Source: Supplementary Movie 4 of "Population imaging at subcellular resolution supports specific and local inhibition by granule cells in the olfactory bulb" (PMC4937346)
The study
The authors use multiphoton calcium imaging in living mice to record odor responses of granule cells, the axon-less inhibitory interneurons of the olfactory bulb, in their cell bodies and in their dendrites.

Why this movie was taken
It belongs to the part on individual apical dendrites. Granule cells in an adult, anaesthetised mouse were sparsely labelled by lentivirus carrying tdTomato and the calcium sensor GCaMP3 (brighter when calcium rises). Single panel, one thin optical section. The first frames show resting fluorescence in grey scale; the movie then switches to a colour map of relative fluorescence change, where redder means a larger increase (reddest about 25% above rest). The odor is ethyl tiglate; odors were given for 5 s in this study, and a red dot at top right marks the presentation. The clock at bottom right is in seconds, with 0 s at odor onset. Imaging was typically at 4 Hz. The scale is not known for this movie.

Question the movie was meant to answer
Does fluorescence in the dendrites change around odor presentation, and if so where, when and for how long?

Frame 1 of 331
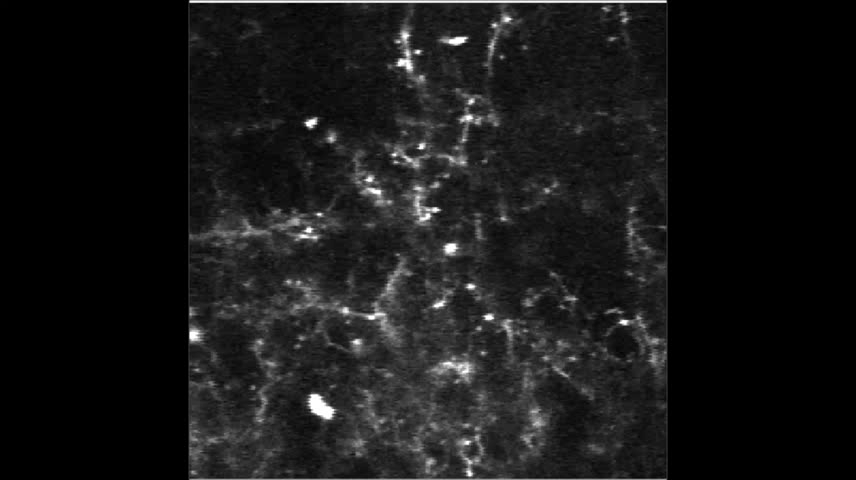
Granule cells of the olfactory bulb have no axon, so their apical dendrites both receive input and deliver output. Their spines form reciprocal synapses with mitral and tufted cell dendrites: glutamate released by those cells depolarises the spine, calcium enters through NMDA receptors and voltage-gated channels, and the spine releases GABA back. From other work, calcium can stay in one spine, spread along a branch, or fill the whole tree when the cell spikes, and that reach probably decides whether inhibition stays local or extends to many mitral and tufted cells. Ethyl tiglate will test which of these occurs in a living, anaesthetised animal.

For now the dendrites are shown at rest, in the baseline grey-scale view with no odor mark. Sparse labelling picks out thin branches studded with bright dots, probably spines and varicosities. The branches break off because they leave the thin optical section, so pieces cannot safely be assigned to one cell. Dark round gaps bordered by labelled processes are probably unlabelled cell bodies or vessels in cross-section. Resting brightness reflects sensor amount and dendrite volume as well as calcium, so the brightest spots, including the large compact body, are not necessarily the most active. Only change from this baseline will report a response.

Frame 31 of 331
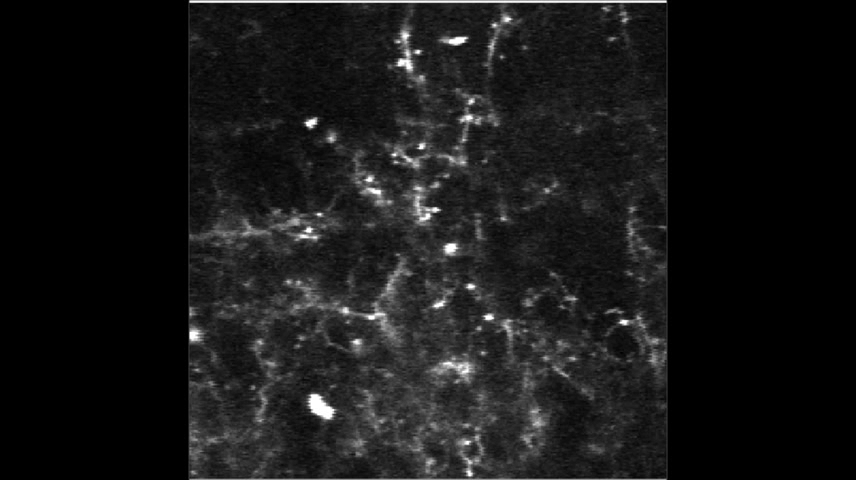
The dendrites remain at rest: no branch, spine or varicosity brightens or dims, and neither the odor mark nor the clock has appeared. This does not show that the granule cells are silent. The view matches the first frame almost point for point, so it is probably one resting image held on display, which could not reveal spontaneous activity. Even in live recording, GCaMP3 is known from other work to report single spikes and small synaptic inputs weakly, so brief calcium entry into a few spines, driven by ongoing mitral and tufted cell firing, could pass unseen.

This rest view mainly provides an anatomical map. The spine-studded branches near the centre and the long process entering from the side are the compartments to compare once relative change is displayed, to see whether calcium rises at isolated points or along whole branches.

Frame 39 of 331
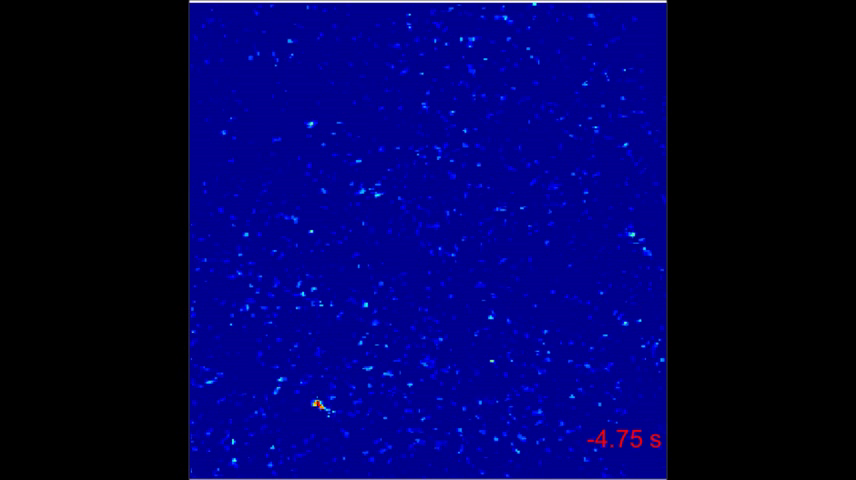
The granule cell dendrites show no coordinated calcium rise 4.75 s before the odor. No process lights up along its length in this first view of relative change, including the long one entering from the side. Faint, scattered points are mostly what photon noise would produce. A few fall on the spine-studded branches, where spontaneous glutamate release from mitral and tufted cells could in principle raise calcium in single spines, but one time point cannot separate that from noise.

The exception is the large compact body, which reaches the top of the range in a small patch with a weaker tail. A local calcium rise is possible, but a slight tissue shift from breathing or heartbeat could produce the same patch in so bright an object, and its identity is unknown. Whatever its cause, it precedes the odor and cannot be a response to it. This quiet state, if it persists, is the baseline against which the ethyl tiglate response can be judged.

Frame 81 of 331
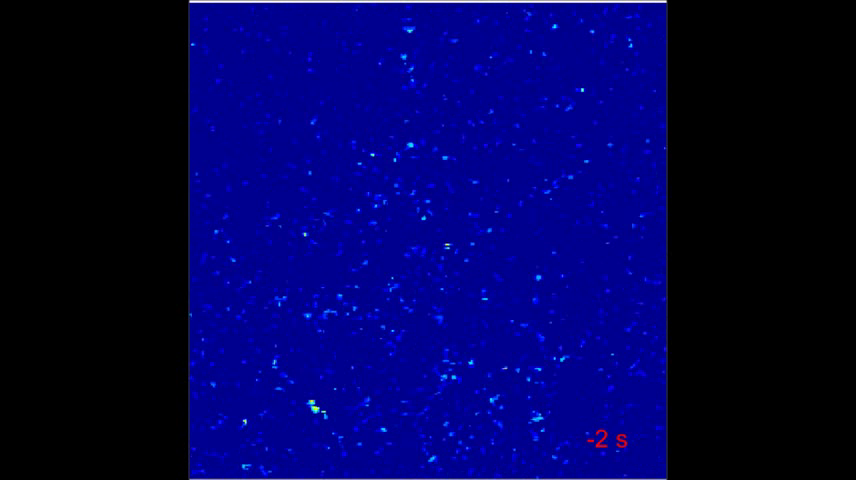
The granule cell dendrites stay quiet up to 2 s before the odor, with no branch brightening along its length and no wave of calcium moving between compartments. A spike spreading through a whole tree would be expected to light connected stretches together, so the visible segments give no sign of one, although single spikes could still escape GCaMP3.

The large compact body flickers rather than responding: its patch nearly vanishes within half a second, breaks into separate small spots, fades, then returns more weakly by -2 s. Other bright compact objects flicker too but not in step with it, and flicker is generally stronger where resting signal is stronger. Photon noise in a very bright object is therefore likelier than calcium entry or a movement shared by the whole tissue.

Tiny points among and just below the central spine-studded branches also recur, one of them on a compact, very bright object. They could be spontaneous synaptic calcium in single spines, but noise at bright sites would look the same. An odor response must therefore outlast this flicker or extend along a dendrite.

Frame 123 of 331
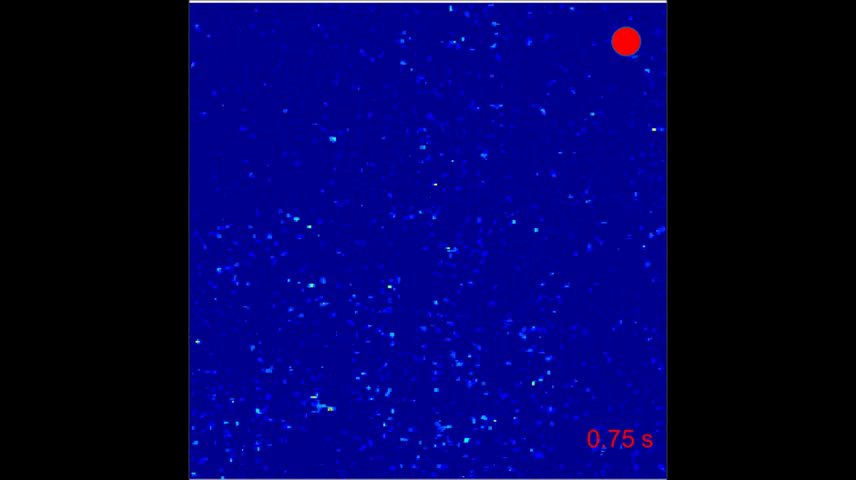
The granule cell dendrites have not visibly responded 0.75 s into the odor. No branch lights up along its length, and the isolated points still change position from one moment to the next, much as they did before onset. The compact body flickers on both sides of odor onset, strongest about 1.5 s before it, so it gives no sign of being driven by ethyl tiglate.

This early silence does not rule out a response. The odor must reach the nose, be inhaled and excite sensory neurons, which then drive mitral and tufted cells before glutamate reaches granule cell spines. Those synaptic steps are fast, so delivery and breathing probably account for much of any delay, with GCaMP3's slow rise adding to it. Spines could already be receiving subthreshold input, with too little calcium entry to stand out from noise. Alternatively, these dendrites may be poorly driven by this odor, or inhibited, which a display of increases would hardly reveal.

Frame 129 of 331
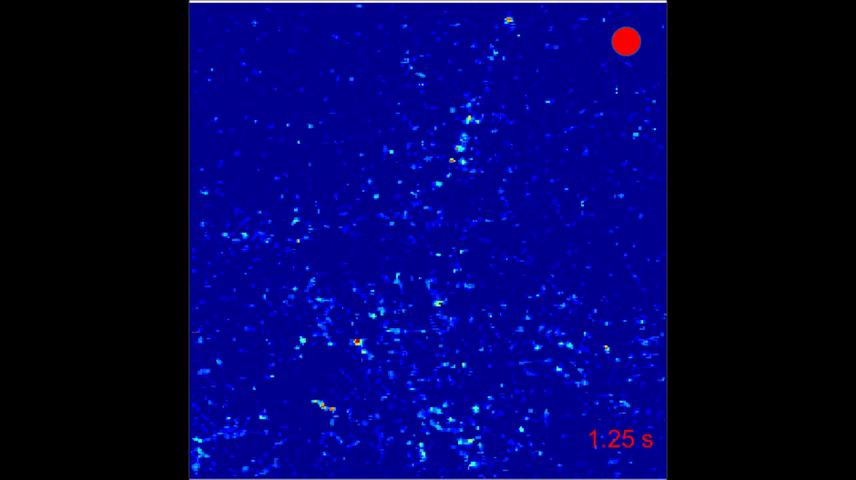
Several granule cell dendrites are starting to respond: a faint rise across the field at 1 s becomes clear at 1.25 s, when calcium signal appears at a row of separate points, forming an oblique line above the central branches. The points stood apart at 1 s and now line up as spines and varicosities along one process would. Weaker signal also becomes denser in the lower half of the field, in broken stretches that skirt dark gaps. Mitral and tufted cells excited by ethyl tiglate are probably releasing glutamate onto many spines within the same quarter second. The beaded pattern would suit local spine entry, but a weak branch-wide rise could look broken up by noise.

Tissue movement is a poor alternative, because it should also raise signal along the edges of other bright structures. The equally bright upper branch beside the oblique process stays dark, and the compact body, redrawn as a thin streak, flickers no more than before. The central branches have only just begun to rise, so these first responders are a selected set of processes rather than everything labelled.

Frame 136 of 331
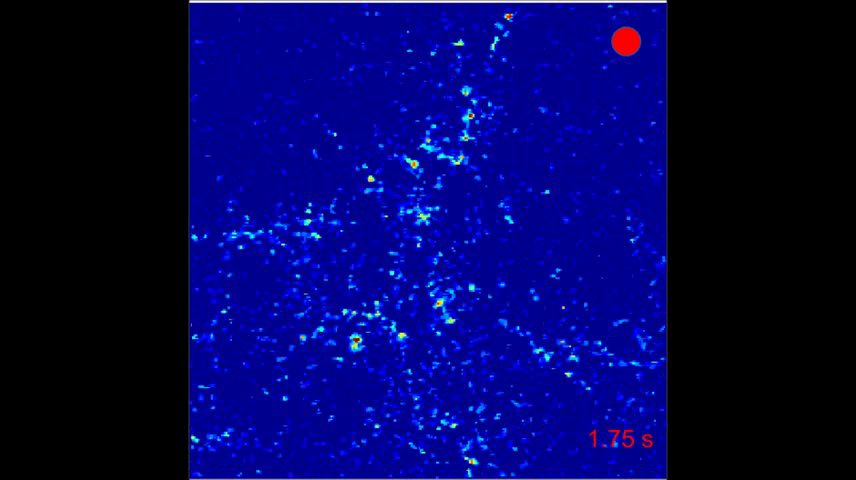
The granule cell dendrites are now responding to ethyl tiglate, with calcium building along several branches between 1.25 and 1.75 s, but not all at once. The oblique process above the centre leads: it is already strong at 1.25 s and gains less than twofold over the next half second. The central branches and the process entering from the side are barely raised at 1.25 s, then gain three- to fivefold. Broken stretches strengthen on the opposite side too. Meanwhile the compact body fades out, so a movement pulse brightening everything together is unlikely, although individual points still shift between samples.

Probably, sustained mitral and tufted cell firing is delivering glutamate to many spines, and the later branches receive weaker, later or more slowly summing input. The strongest signal remains beaded, with weaker signal between some beads. That fits many active spines, perhaps with some branch depolarisation, but noise and the thin optical section could also break up a dendrite-wide rise. The order could reflect different cells, or one cell recruited in steps; at 4 Hz, spread within a dendrite cannot be followed directly.

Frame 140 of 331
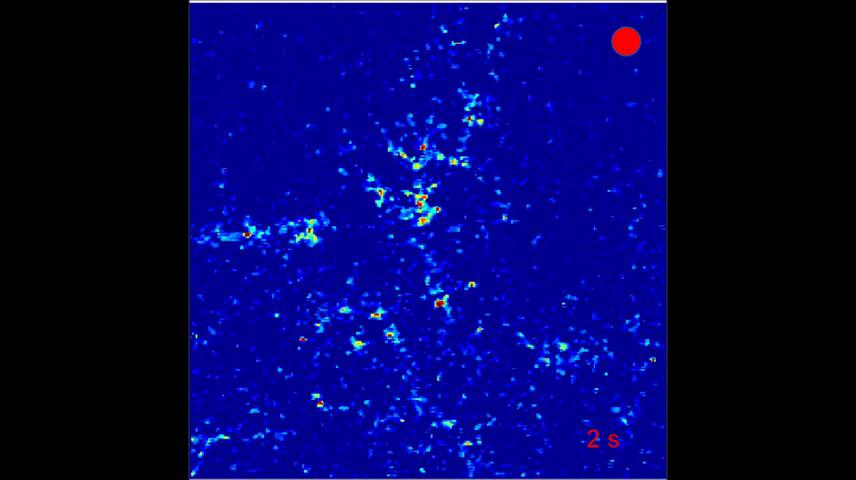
The odor response is strengthening in some granule cell dendrites, but not evenly: between 1.75 and 2 s calcium signal roughly doubles in the central spine-studded branches and in the process entering from the side. Both were already active and now hold denser clusters, several reaching the top of the range, joined by weaker signal. Persistence at the same sites supports calcium accumulation rather than noise, probably because mitral and tufted cells keep releasing glutamate faster than calcium is cleared.

The oblique process, which led the response, has stopped gaining over the same quarter second. Its far end even dims, though by little more than its usual sample-to-sample scatter, and below the centre one bright spot dims while a neighbouring one intensifies. A single spike filling one tree would not readily explain branches that level off at different times, so inputs of differing strength or timing are plausible. These pieces may belong to different cells, however, so compartment-by-compartment independence is not shown.

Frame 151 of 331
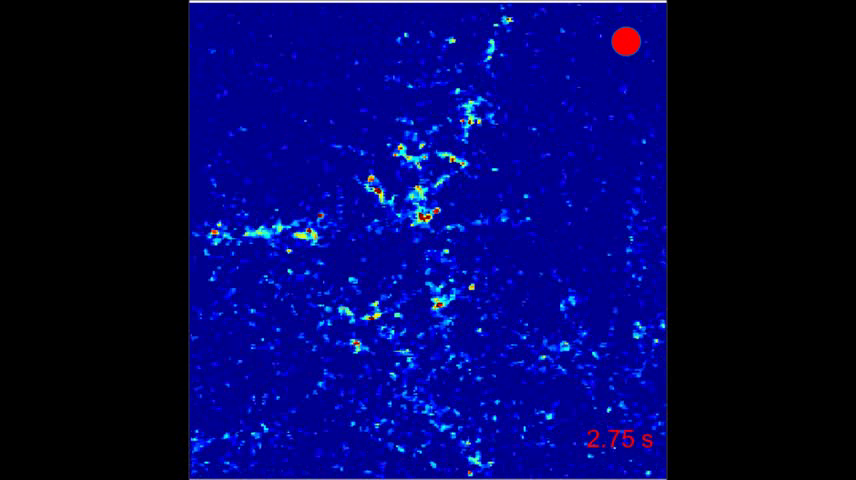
The granule cell dendrites hold their odor response through 2.75 s rather than producing a brief transient. The central spine-studded branches and the process entering from the side stay active in every sample, and by 2.75 s their signal has joined into more continuous stretches, with short branches traced along their length. Pooling the samples from 2.25 to 2.75 s gives the same picture: relative to resting brightness, the stretches between beads gain almost as much as the beads. Calcium is therefore probably raised in the shafts as well as in spines, through voltage-gated channels opened by summed input or spikes, although blur from bright spines could add some. The beads may stand out mainly because they hold more sensor, since the displayed change appears to grow with resting brightness. A horizontal branch below the centre differs, with strong beads and little signal between them.

Below the centre, one spot peaks at 2.25 s, nearly disappears at 2.5 s and returns at 2.75 s, while others come and go in the opposite order. GCaMP3 can lose calcium with a half-time near 0.13 s at body temperature in vitro (PMC4630588), so one dim sample does not exclude real calcium change, but noise at single spots is likelier.

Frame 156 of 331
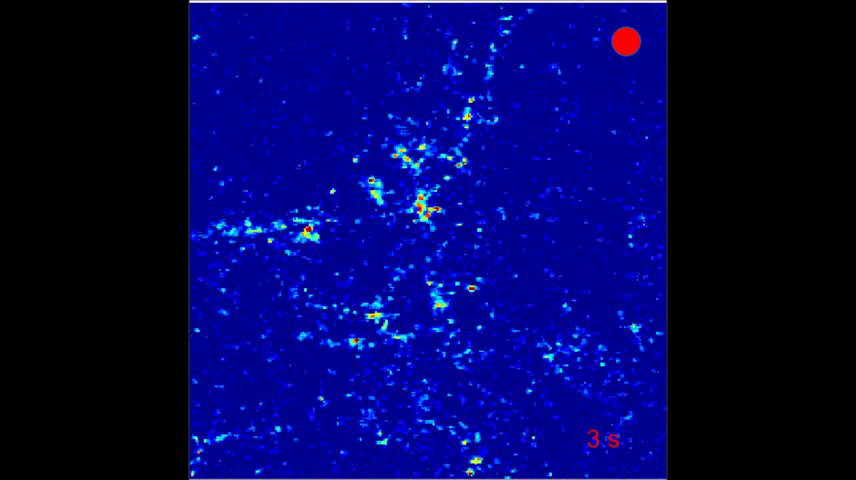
The granule cell dendrites are holding their odor response at 3 s rather than extending it. The central spine-studded branches and the inner end of the process entering from the side stay active, within a few to about ten percent of their level at 2.75 s, and below the centre the same few spots persist. Calcium entry is probably roughly balancing removal by pumps and exchangers. In anaesthetised mice, mitral and tufted cell signals rise with each breath, at about 0.8 breaths per second under ketamine and xylazine (PMC3610170), slow enough for 4 Hz sampling to follow. If breathing was similar here, the steady level suggests that dendritic calcium sums over breaths rather than falling fully between them.

The short branches near the centre look more beaded in this sample, but the total signal between their beads is unchanged. The beading is therefore probably noise breaking up a continuous rise, not calcium retreating from shaft to spines. The outer part of the side process is slightly weaker, by no more than its ordinary scatter. Sustained activity along these branches is supported; whether it spreads from spines or arises in the shaft is not settled.

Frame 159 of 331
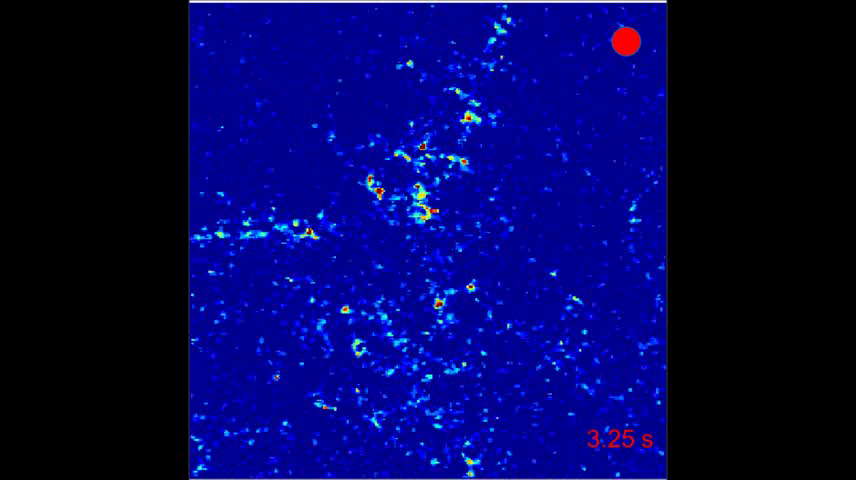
The granule cell dendrites keep their calcium raised at 3.25 s. The central spine-studded branches, the process running up from them and the inner end of the side process remain active, and weaker signal traces the side process outward. Continued glutamate release from mitral and tufted cells probably renews calcium entry there, because GCaMP3 and the cell's own calcium removal should let the signal fall within a fraction of a second otherwise.

Below the centre, two neighbouring spots persist, one now stronger, so they are good candidates for active spines or varicosities. A small ring nearby belongs to a third such site: it outlines a round, bright varicosity that has been lit in every sample since 1.25 s, dimmer now at its centre. Along the horizontal branch, one bead weakens as another strengthens, and an isolated spot appears elsewhere. Such single-sample exchanges at small sites are as large as the noise there, so they are weak evidence for input moving between spines. The response is maintained at particular sites and branches, without a clear new spread through the visible dendrites.

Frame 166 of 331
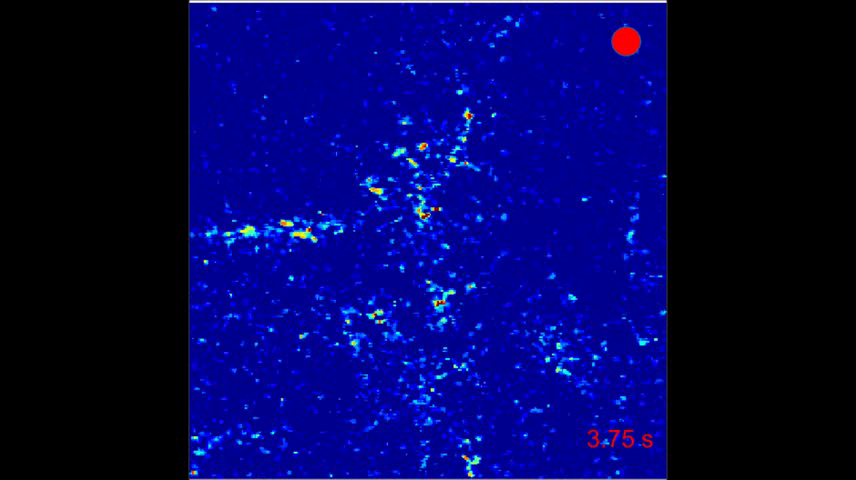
The granule cell dendrites remain active at 3.75 s, with a modest change in balance between compartments. The process entering from the side gains calcium signal over two successive samples, first broadening, then reaching high levels at several points along its length, for a gain of about a quarter. The central branches stay active at recurring sites, though more patchily, while the far end of the process running up from them falls to about a third of its level at 3.25 s. Different mitral and tufted cell inputs to these pieces could explain the contrast, particularly if they belong to different cells. A slight tilt in focus could also favour one side, because the gain on the side process and the loss at the far end go together.

Below the centre, the round varicosity that formed a ring dims at 3.5 s and is bright again at 3.75 s, so its activity has not ended. The isolated spot does not return and is probably noise. Of the neighbouring pair, one stays strong while the other is weaker but still lit, so both remain candidates for active spines or varicosities.

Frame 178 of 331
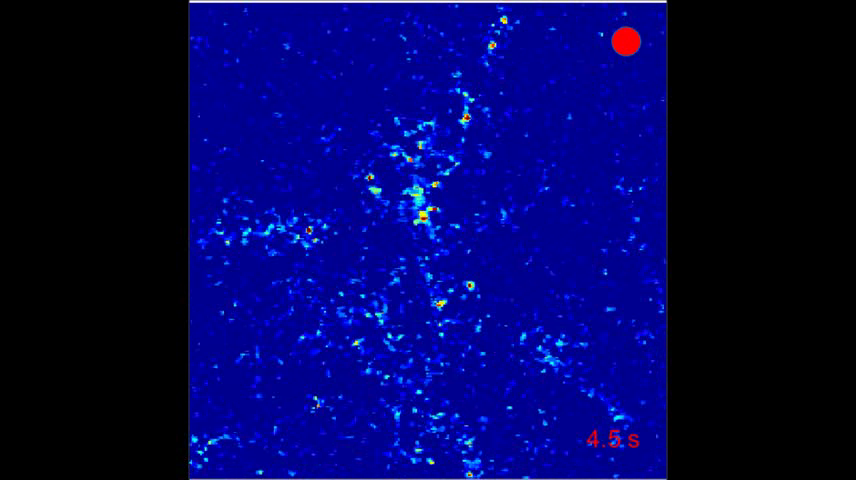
Granule cell dendrites keep responding as the odor nears its end, but the side process varies from sample to sample. Its signal drops by 4 s, fully recovers at its inner end at 4.25 s, and by 4.5 s is weak apart from one intense point there. Breath-paced mitral and tufted cell input could contribute, but so rapid a drop and return also suggests noise or a focus shift, and the earlier gain on this process was not a lasting change.

The central branches remain active in every sample at a nearly constant level, and carry denser signal at their lower end by 4.5 s, so the whole field is not simply fading. Below them, the strong spot weakens and breaks up at 4.25 s, then returns, while the separate small spot beside it, lit in every sample since 1.5 s, continues. Both are plausible spines or varicosities with renewed calcium entry. Two points far up the oblique process are bright only at 4.5 s, too brief to show spread.

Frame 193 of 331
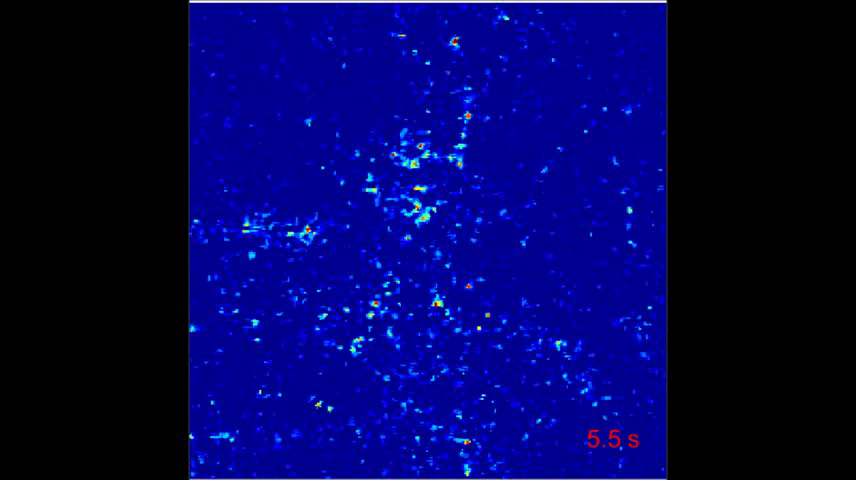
Granule cell dendrites stay active through the end of the odor and for at least 0.5 s after it. Within this last second their calcium signal is strongest at 5 s, when the central branches hold dense, high clusters and the side process lights as a row of beads along much of its length, but it only regains, and does not exceed, the level near 2.75 s. That recovery means the side process's weakness at 4.5 s was not a lasting decline.

Once the odor mark disappears, at 5.25 s, the signal thins in both places and below the centre, but the same main sites remain active at 5.5 s. Mitral and tufted cell firing may be falling, though the odor probably clears from the nose as late as it arrived. GCaMP3's own calcium release, with a half-time near 0.13 s at body temperature in vitro (PMC4630588), probably could not carry so much signal for half a second, so calcium entry is likely continuing.

A compact bright object near the top, silent during most of the odor, begins to light from 4.75 s. The responding branches have also shifted very slightly to one side, so slow tissue drift probably explains it rather than a late calcium response.

Below the centre, the strong spot recurs in every sample, strengthening its case as an active spine or varicosity.

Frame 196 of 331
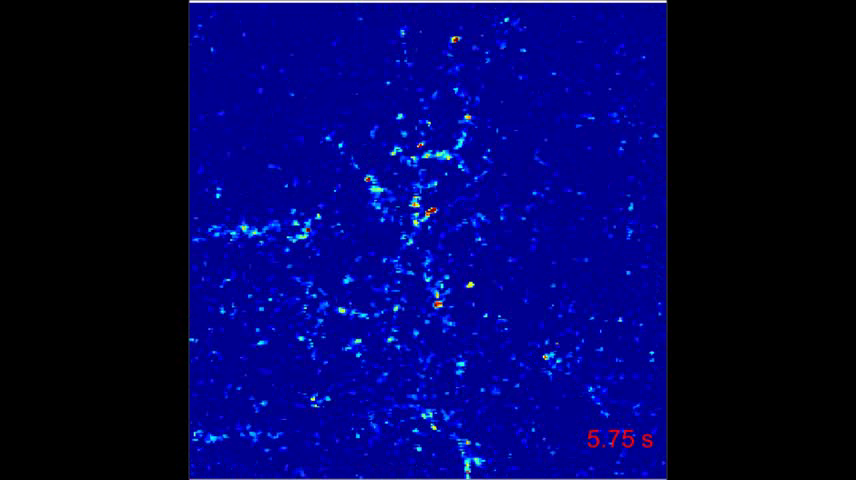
Granule cell dendrites are still active at 5.75 s, about 0.75 s after the odor should have ended, with no general decline since 5.5 s. The central branches keep their main sites, and a short stretch now links them more continuously to the process running up from the centre. The side process carries signal further outward. A process at the far lower edge, active since the response began, is again near its full odor level.

This persistence is more than passive loss of calcium from GCaMP3 would be expected to leave. Mitral and tufted cells are therefore probably still releasing glutamate, driven by odor remaining in the nose or by network after-activity. Lingering odor fits best with the onset: the response took more than 1 s to emerge, so its end should lag by a similar time if delivery and breathing set the delay. The small gains since 5.5 s are within ordinary scatter and need no new burst of input.

Below the centre, the strong spot persists again, while a bright bead on the horizontal branch dims within this sample. That single dim sample could be noise or real clearance.

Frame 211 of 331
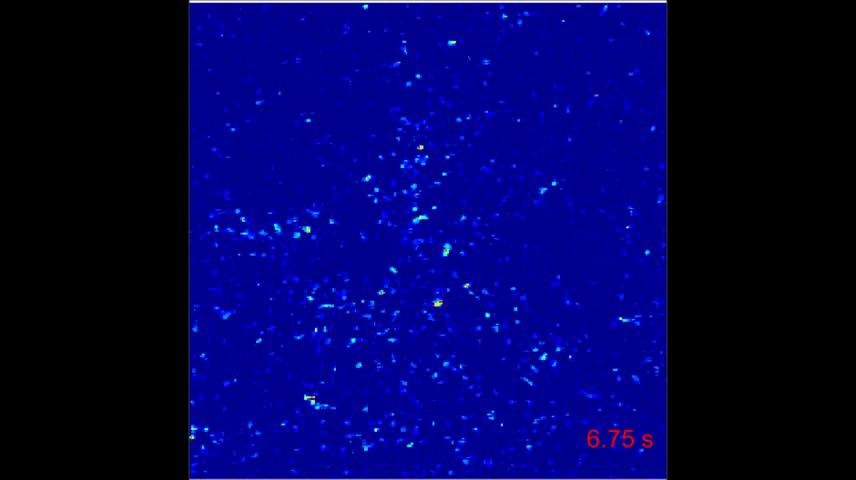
The granule cell dendrites are now losing their odor response: calcium stays high at 6 s, about 1 s after the odor should have ended, then falls at most active sites by 6.75 s. At 6 s the central branches still hold dense clusters, at about 70% of their highest level. They then step down at 6.25, 6.5 and 6.75 s, to weak remnants. The side process thins to faint beads over the same samples. Decline thus sets in a little over 1 s after the odor mark disappears, about the delay with which the response began. The response is therefore probably a roughly 5 s episode shifted late by delivery and breathing, rather than a long after-discharge.

Falling mitral and tufted cell input, with pumps and exchangers clearing calcium, suits a decline over several samples and compartments. The lower-edge process fades with the rest.

Branches do not end quite together. The oblique process, first to respond, is back at rest by 6.75 s. A small cluster beside the central branches peaks again at 6.25 s before dropping, and the recurring spot below the centre is still lit, so recovery is incomplete. Different inputs or different clearance could explain this order.

